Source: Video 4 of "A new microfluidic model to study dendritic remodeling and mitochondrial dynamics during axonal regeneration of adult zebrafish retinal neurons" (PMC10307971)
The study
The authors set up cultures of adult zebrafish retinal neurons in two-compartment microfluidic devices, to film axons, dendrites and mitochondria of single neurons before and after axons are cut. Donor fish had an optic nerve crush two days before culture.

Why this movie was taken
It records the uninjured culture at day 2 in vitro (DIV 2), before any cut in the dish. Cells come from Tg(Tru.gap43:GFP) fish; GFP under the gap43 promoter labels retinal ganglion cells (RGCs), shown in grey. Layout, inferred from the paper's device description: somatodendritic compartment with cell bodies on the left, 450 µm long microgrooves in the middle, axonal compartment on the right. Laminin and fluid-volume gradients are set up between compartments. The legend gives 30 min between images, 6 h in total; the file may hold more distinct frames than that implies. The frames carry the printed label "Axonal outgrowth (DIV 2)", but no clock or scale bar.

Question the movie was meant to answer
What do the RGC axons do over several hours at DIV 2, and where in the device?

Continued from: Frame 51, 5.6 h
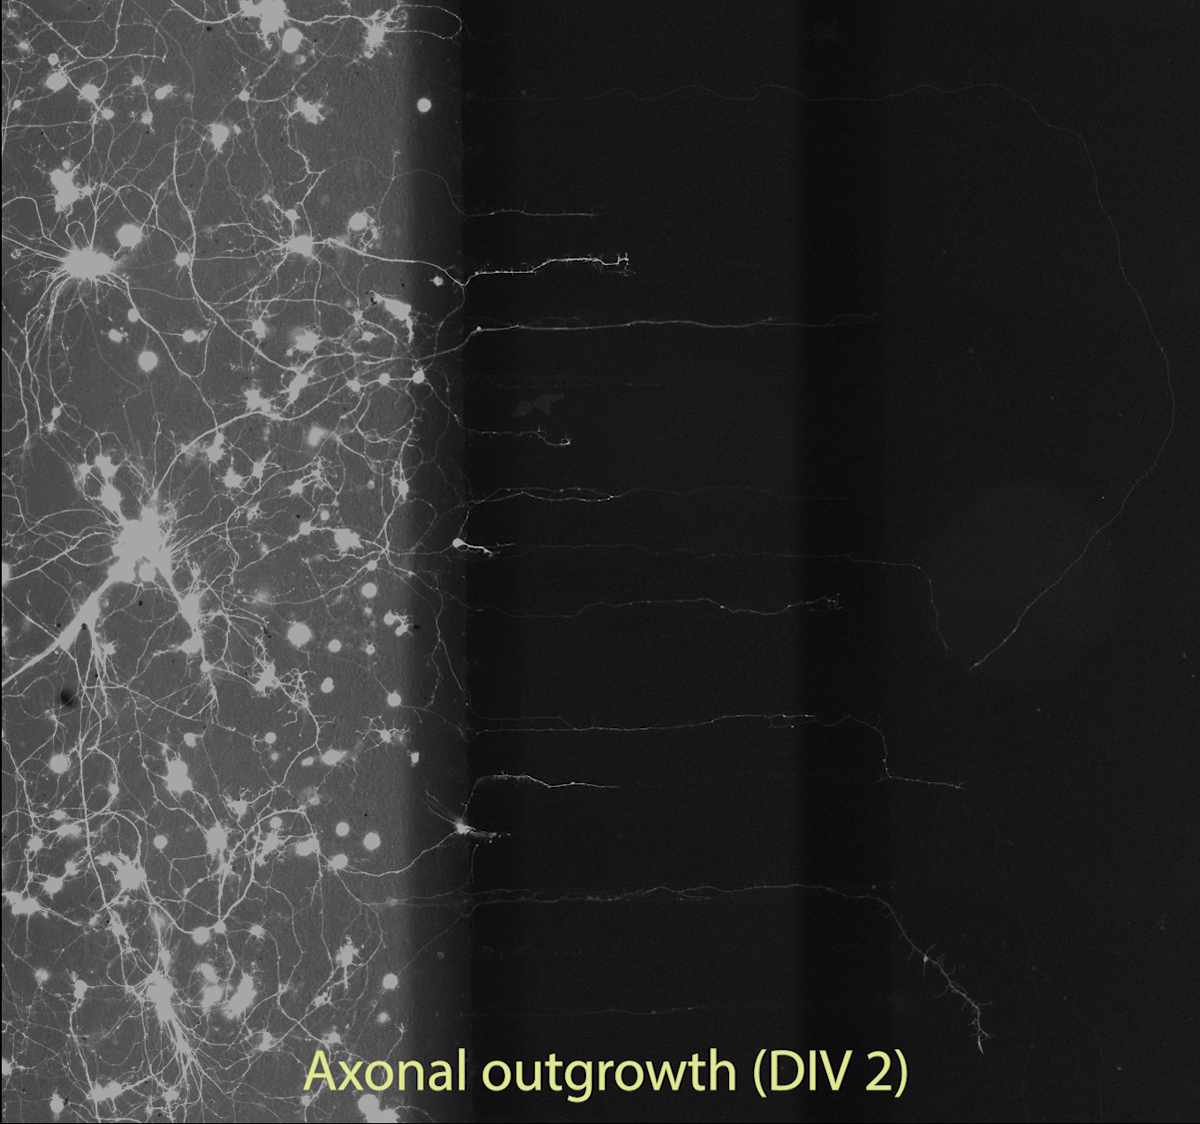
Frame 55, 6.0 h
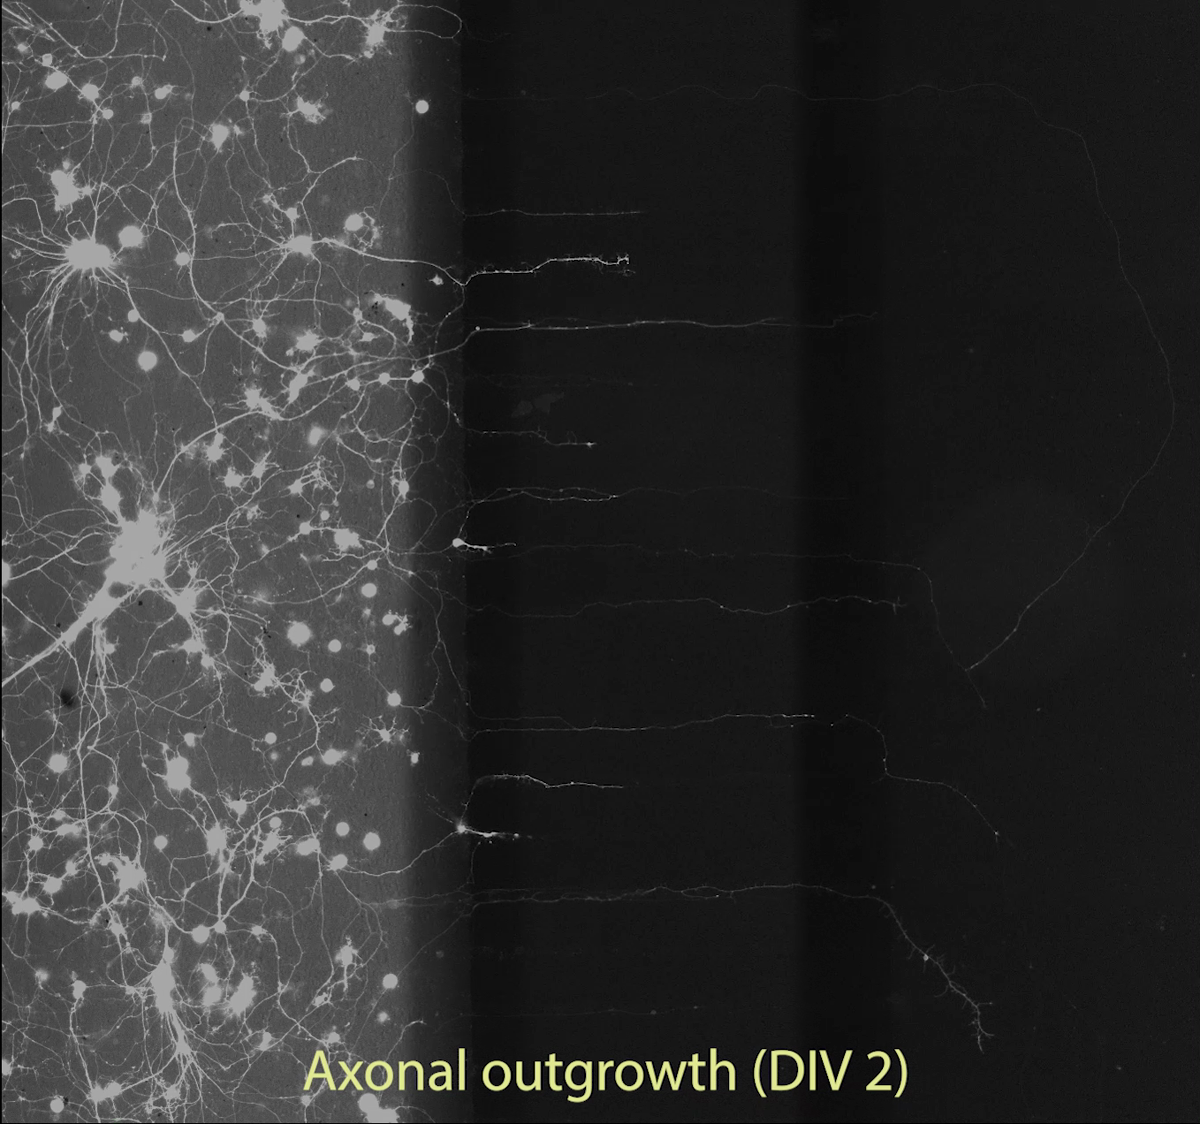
The RGC axons are still growing after six hours, so uncut outgrowth is sustained even though individual growth cones pause. The faint middle axon gains roughly 70 µm, touching the paused leading tip and passing it without visibly collapsing or turning to follow that axon. Its clockwise curve also eases into a slight opposite bend, weakening my intrinsic-bias reading. The axon that had joined the faintest axon's track gains about 65 µm: it leaves that track where the older axon begins its bend, cuts across the corner and meets it again farther along. Its contact with the older axon is therefore loose, and meeting it again could be attraction or chance.

The third entrant emerges from its groove after gaining about 70 µm, without the sharp turn its neighbour made. Inside the grooves, the slim axon beside the elaborate tip adds about 40 µm, regaining the length its thin tip had slowly lost since the start, so retraction need not end growth. The newest recruit's hook resolves into about 25 µm of straight growth, suggesting brief exploration. The lower bundle stays paused and the elaborate tip stalled.

The largest soma cluster tightens: a neighbouring round cell is no longer distinct from it, and one arm's link shortens, consistent with neurite tension or with somata migrating together.

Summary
These adult zebrafish RGCs express GFP from the regeneration-associated gap43 promoter, and the earlier nerve crush probably primed them to grow. Known axon growth combines actin-driven traction on laminin, microtubule advance and supply from the soma. At 0.0 h most axons ended inside the microgrooves, with at least two well into the axonal compartment. The brighter of these, the leader, grew roughly 670 µm by 4.1 h (scaled to groove length; about 50–110 µm per half-hour step), curving back toward the grooves, then paused to the end. The fainter one apparently withdrew about 300 µm by 1.1 h, then regrew along part of its old course, forked by 3.8 h and extended both branches to the edge of the filmed area by 5.6 h. From about 1.6 h new axons entered the grooves, and another followed at 4.4 h. The lower bundle reached the exit by 2.7 h, turned by 3.8 h, then paused from 5.6 h with side processes. Three later entrants were emerging by 5.2–6.0 h; one joined the fainter axon's track. One elaborate tip stayed stalled throughout, and a bright segment receded until about 3.8 h. Two forked tips resolved to one branch, probably through microtubule capture, while the fainter axon kept two. Meanwhile the largest soma cluster reshaped and compacted, through migration, neurite tension or both.

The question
Uncut RGC axons mostly extend through the grooves and into the axonal compartment, but each does so on its own schedule, with pauses, stalls, branching, withdrawal and regrowth. The grooves keep growth nearly straight; beyond them axons turn, branch, cross and sometimes follow one another. Growth continues to 6.0 h, while new neurites still enter from the somatodendritic side. The movie answers this clearly for the brighter axons: comparing 0.0, 1.6, 3.8, 4.4 and 6.0 h shows what happens and where. The file holds 13 distinct images, which fits the stated 30 min over 6 h, so rates follow, but events shorter than half an hour are invisible. It does not show why. Without altered gradients, their role is untested, and thin dim axons may be missed.

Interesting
First, withdrawal did not end growth. The fainter axon in the axonal compartment lost most of its outer length by 1.1 h, regrew through the same bend, then took a new course. The loss and regrowth are fairly clear, their cause unknown; partial fading at 0.0–0.8 h is possible. A membrane marker imaged every few minutes would show whether a thin trace remained to guide regrowth. A separate bright segment moved back toward the soma while a faint thread persisted ahead, its end fixed; one axon may have retracted along a companion, or GFP-rich material may have moved within one axon. Sparse two-colour labelling would separate these.

Second, several axons turned clockwise after leaving the grooves, but the one that swung outward at 5.6 h did so exactly where it met another axon and ran along its track. The overlap is clear, and guidance by contact likely. An exit edge, laminin pattern, flow or intrinsic bias may contribute to the other turns; confidence in a shared bias is low. Cutting the guiding axon before the follower arrives would test contact guidance; uniform laminin, reversed flow and many tracked axons would test the rest.

Third, a small soma cluster merged into the largest one by 1.6 h, and a lobe moved out along the same neurite fan from 4.1 to 5.2 h before drawing back by 6.0 h. The movement is clear, the force is not. The authors' migration movie of this culture type shows RGC somata travelling and reversing, and they call this active migration; neurite tension could also act. Laser-cutting taut neurites should cause recoil if tension drives it; myosin II inhibition would affect both.

